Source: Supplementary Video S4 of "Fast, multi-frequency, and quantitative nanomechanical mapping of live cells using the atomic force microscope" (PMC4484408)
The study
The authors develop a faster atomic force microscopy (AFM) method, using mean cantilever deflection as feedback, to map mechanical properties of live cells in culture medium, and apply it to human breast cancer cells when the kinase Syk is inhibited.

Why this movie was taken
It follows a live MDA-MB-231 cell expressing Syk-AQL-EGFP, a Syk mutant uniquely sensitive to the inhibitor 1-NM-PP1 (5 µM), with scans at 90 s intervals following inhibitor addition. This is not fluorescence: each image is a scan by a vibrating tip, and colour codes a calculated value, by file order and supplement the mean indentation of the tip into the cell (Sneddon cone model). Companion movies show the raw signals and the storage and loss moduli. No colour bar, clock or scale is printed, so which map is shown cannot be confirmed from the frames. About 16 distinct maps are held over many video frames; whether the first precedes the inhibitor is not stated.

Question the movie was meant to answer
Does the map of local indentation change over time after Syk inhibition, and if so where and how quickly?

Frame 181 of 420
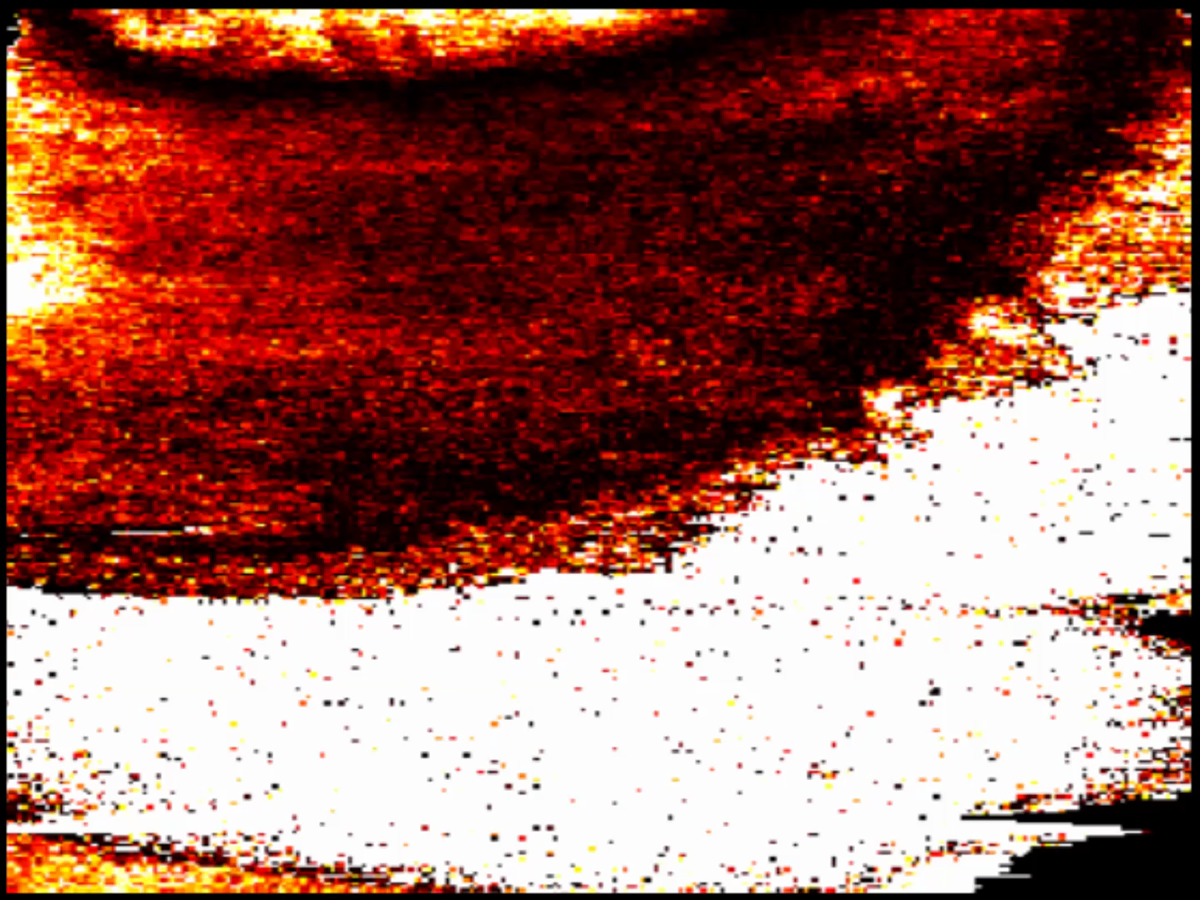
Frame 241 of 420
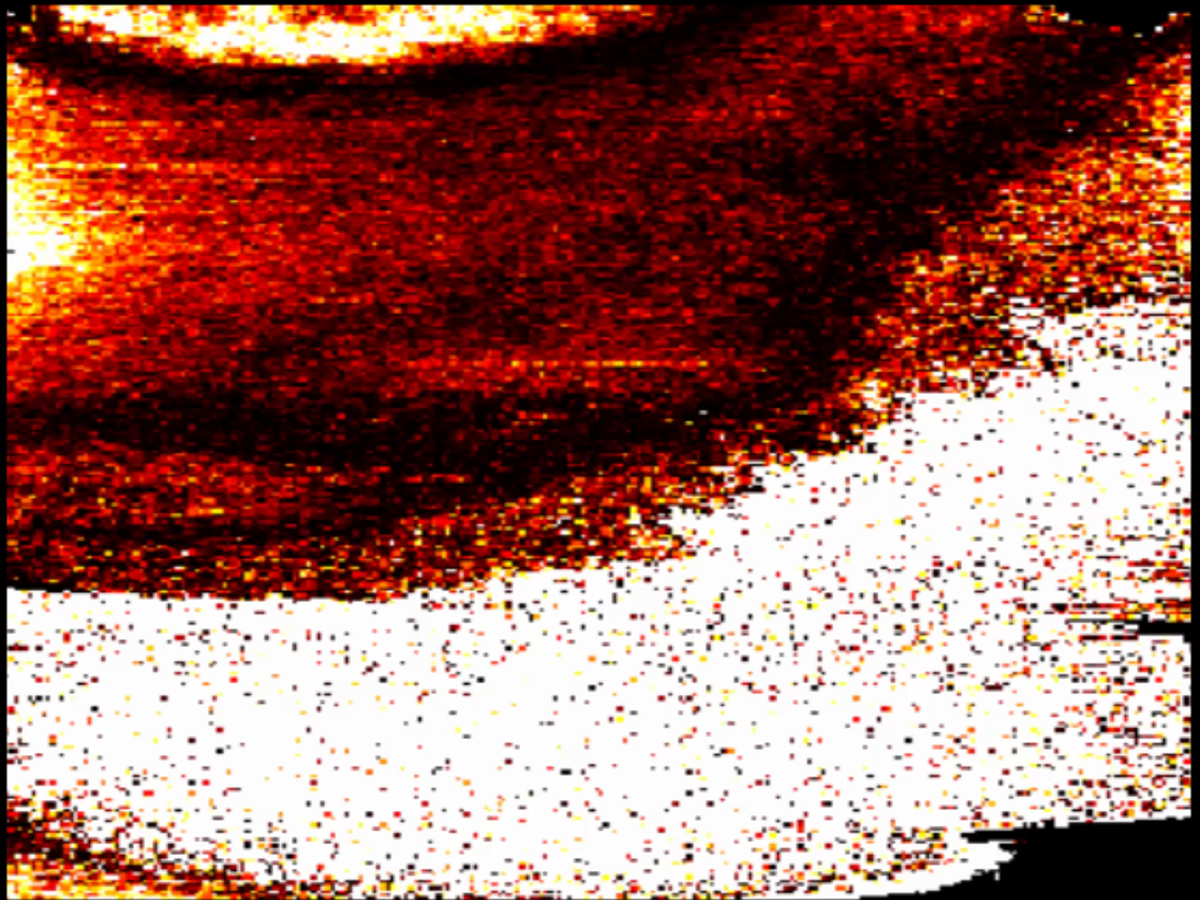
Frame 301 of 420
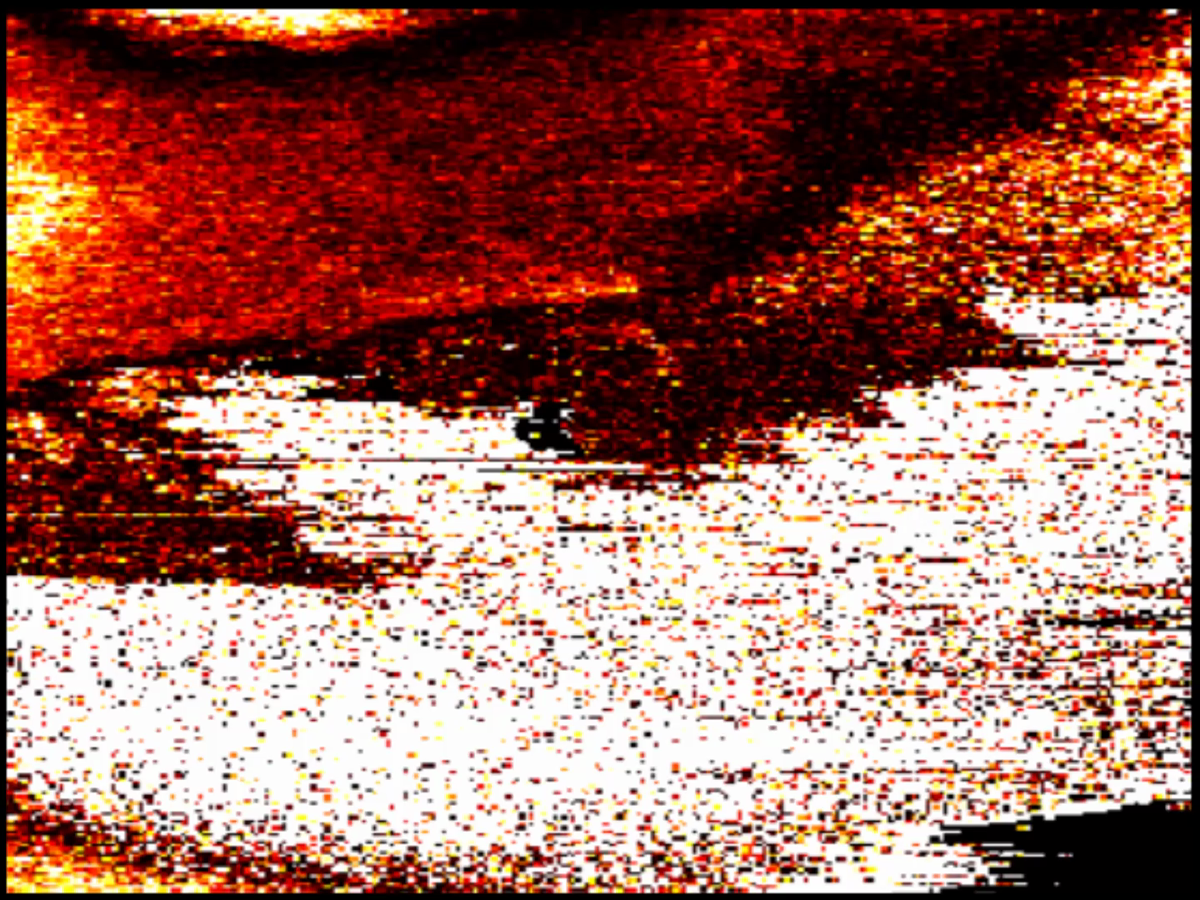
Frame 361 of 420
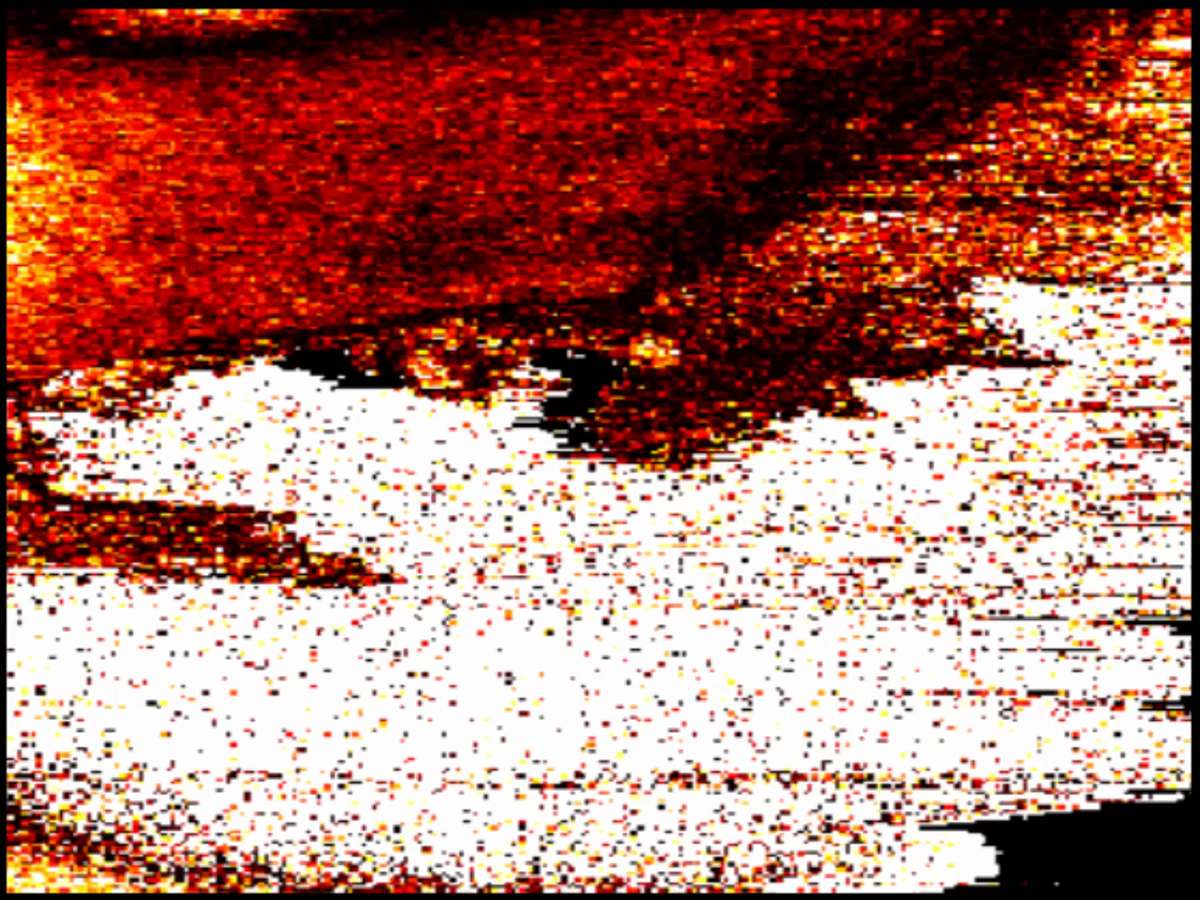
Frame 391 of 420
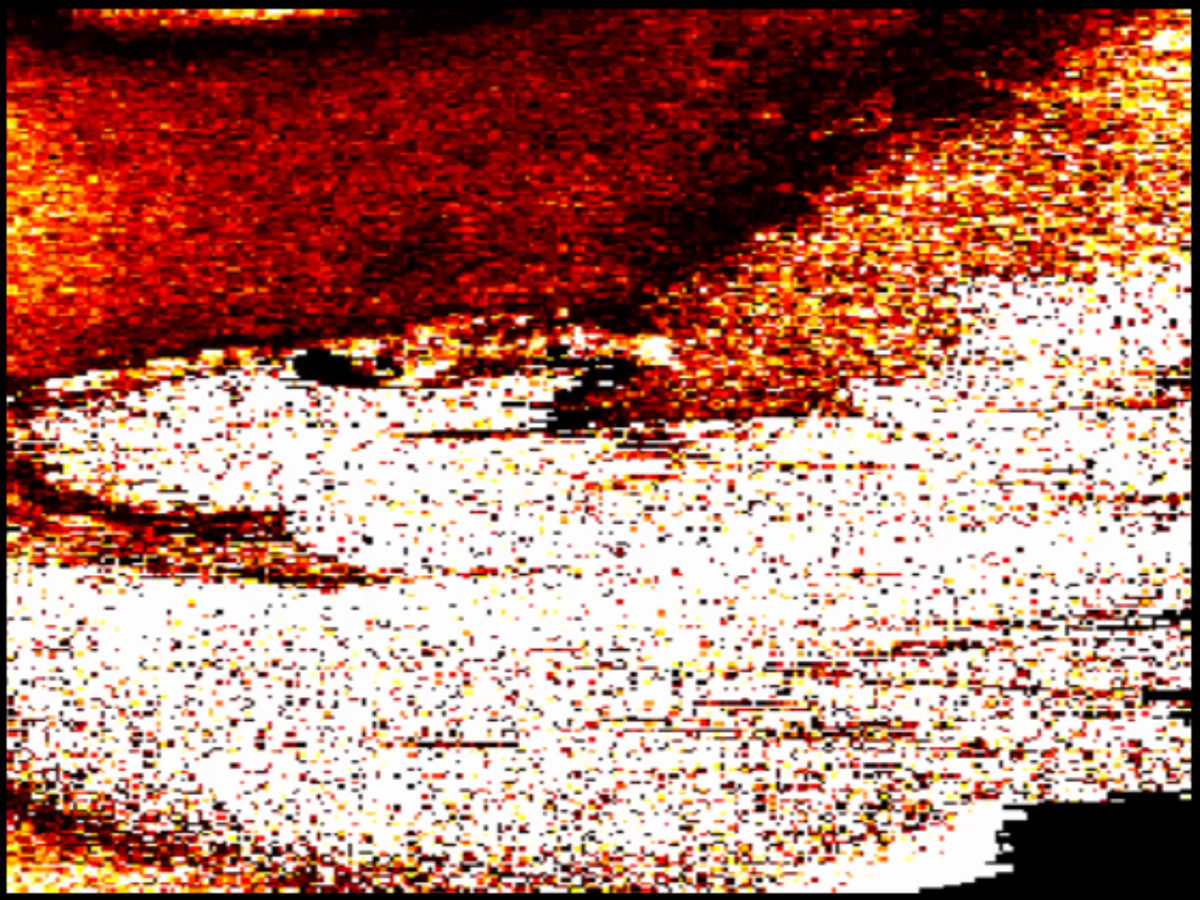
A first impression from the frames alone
The lamella opens from the inside, in a band that had become the softest zone one map earlier. Seen: a low-modulus band forms parallel to the margin (faint at 212, distinct at 241). The next map shows dish-like values inside that zone while strands still bridge the outer side, and the gap then reaches open dish. Established: ordinary retraction usually withdraws the outer edge, whereas an internal opening needs local loss of support or adhesion, or excess tension. Inference: softening may precede rupture and predict its place, through loss of actin support, local de-adhesion or transcellular-tunnel-like dewetting. The scanning tip could equally have weakened and torn the sheet.

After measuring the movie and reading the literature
A cell's thin edge opens from the inside
In the one cell filmed, after the enzyme Syk was blocked, a gap opened inside the thin cell edge while its outer rim still held; the place was already soft 90 seconds earlier, but it had been soft before without opening, and other equally soft places never opened.

This rests on one opening in one of one filmed cell, and the tests that would settle its cause cannot be run: there are no unscanned cells, no vehicle or inhibitor-insensitive control, no labels, and no height map.

What is seen is clear. In map 9 (frames 241-270) the thin edge of the cell is unbroken. In map 10 (271-300) it contains a patch that resembles bare dish, with material still outside it. By map 11 the patch joins the open dish. Deflection, amplitude, phase, both moduli and indentation all show it. On the left the outer margin moved only 1-4 rows as the hole appeared, while a bright straight border formed on the cell-body side.

The main file is named as the indentation movie, but the supplement's own stills show it is the storage-modulus movie. The dark band is therefore low modulus, as the first reader thought.

Was the place soft beforehand? Yes, with limits. At map 9 low modulus separates the core hole from other lamella with AUC 0.77, and 0.86 if some movement is allowed. Only 1% of equally flexible placements were as soft for the core hole, and 7% for the larger map-11 opening. But the core site was equally distinctive at map 6, three maps earlier, so it did not newly soften. Without the movement allowance, 12% and 52% of placements were as soft. Only 15% of the softest tenth opened at once and 35% by map 11, and its right part, 617 pixels, had not opened by map 13. The best-fitting shift also runs against the expected direction of retraction. Softness was present before rupture; that it predicts rupture is not shown.

The cause is inferred. I favour contraction of the cell body against a rim that stays partly attached, stretching the sheet between until it opens. The authors' adhesion assay shows that inhibiting Syk-AQL weakens adhesion in bulk, which fits but does not test this. Tearing by a tip that repeatedly crossed the region at about 1.5-2.5 nN is a serious rival.

The source reports edge retraction, adhesion loss and moving actin bands; I found no mention of an internal opening in the passages read, and Figure 6, another cell, shows none. The nearest paper opened, PMC5490010, describes dewetting tunnels in endothelial cells and maps them with AFM after they stabilise. What remains new is small: one Syk-inhibited cancer cell mapped before and after such an opening.

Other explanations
1. Tip-induced tearing, about 25%, may combine with the leading account. For: repeated scanning at about 1.5-2.5 nN; horizontal discontinuities in map 9 loss and A0. Against: the sheet survived the earlier scans and opened locally. Untested: no unscanned control.
2. Local softening causes or forecasts the rupture, about 12%. For: movement-tolerant overlap at map 9 (1% and 7% of placements). Against: equal softness at map 6, 617 soft px that did not open, one event, shift direction.
3. Transcellular-tunnel-like opening (fused upper and lower membranes), about 15% as a subtype of the leading account. For: a bright curved rim in A0 at map 10. Against: it reaches open dish by map 11 and did not reseal by the end; no membrane data.
4. Contact or feedback artefact, under 5% for the hole. Against: A1, phase and modulus all change and stay changed. It does affect details: black patches with high A1 at the right hole edge suggest lost contact; A0 is the feedback signal. A slope or thickness effect on the soft BAND is not excluded, because height is not available.

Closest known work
Nearest: PMC5490010 (passages opened). Transendothelial macroapertures described as cellular dewetting, with AFM elasticity maps showing a stiff actin line at tunnel edges. Same: opening inside a thin spread cell, mapped by AFM. Differs: RhoA-inhibited endothelial cells; AFM started once the tunnel was stable. Left as new: only that one Syk-inhibited cancer cell was mapped before as well as after opening.
PMC10959525 (passages opened): lower cell height and disrupted actin favour tunnel nucleation; it cites Ng et al. 2017 (not opened) that apical compression can nucleate tunnels, which fits both thinning and tip force. No prior modulus map in the passages read.
PMC4348644 (passages opened): says AFM tip motion often damages samples and cantilever collision often damages cells; supports the tip rival.
PMC4484408 (source, opened): same data; retraction and actin bands, no internal opening mentioned.

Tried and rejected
Hole as splice or display artefact: rejected, channels agree over several maps. Low A0 as a predictor: for the core hole AUC 0.58-0.83, 0.66 at map 9, with 57% of placements as low; for the map-11 hole 0.65-0.73, 27% as low. The largest map-9 A0 gap (493 px) did not open; the next (348 px) lies 60% in the A0 void but 0% in the core modulus hole. Soft band as a product of low A0: E and A0 uncorrelated at map 9 (r = -0.08). Loss modulus was higher at the site beforehand (AUC 0.69-0.82 at maps 4-8, 0.59 at map 9, mask including rim fragments), so it was not a late marker either, and it saturates at map 10. Depth-matched E AUC at map 9: 0.74 core, 0.61 map-11 hole; maps 4-6 gave 0.78-0.79 and 0.67-0.69. My first view, that the overlap was no better than chance, was changed by the movement-tolerant test. Masks depend on thresholds.

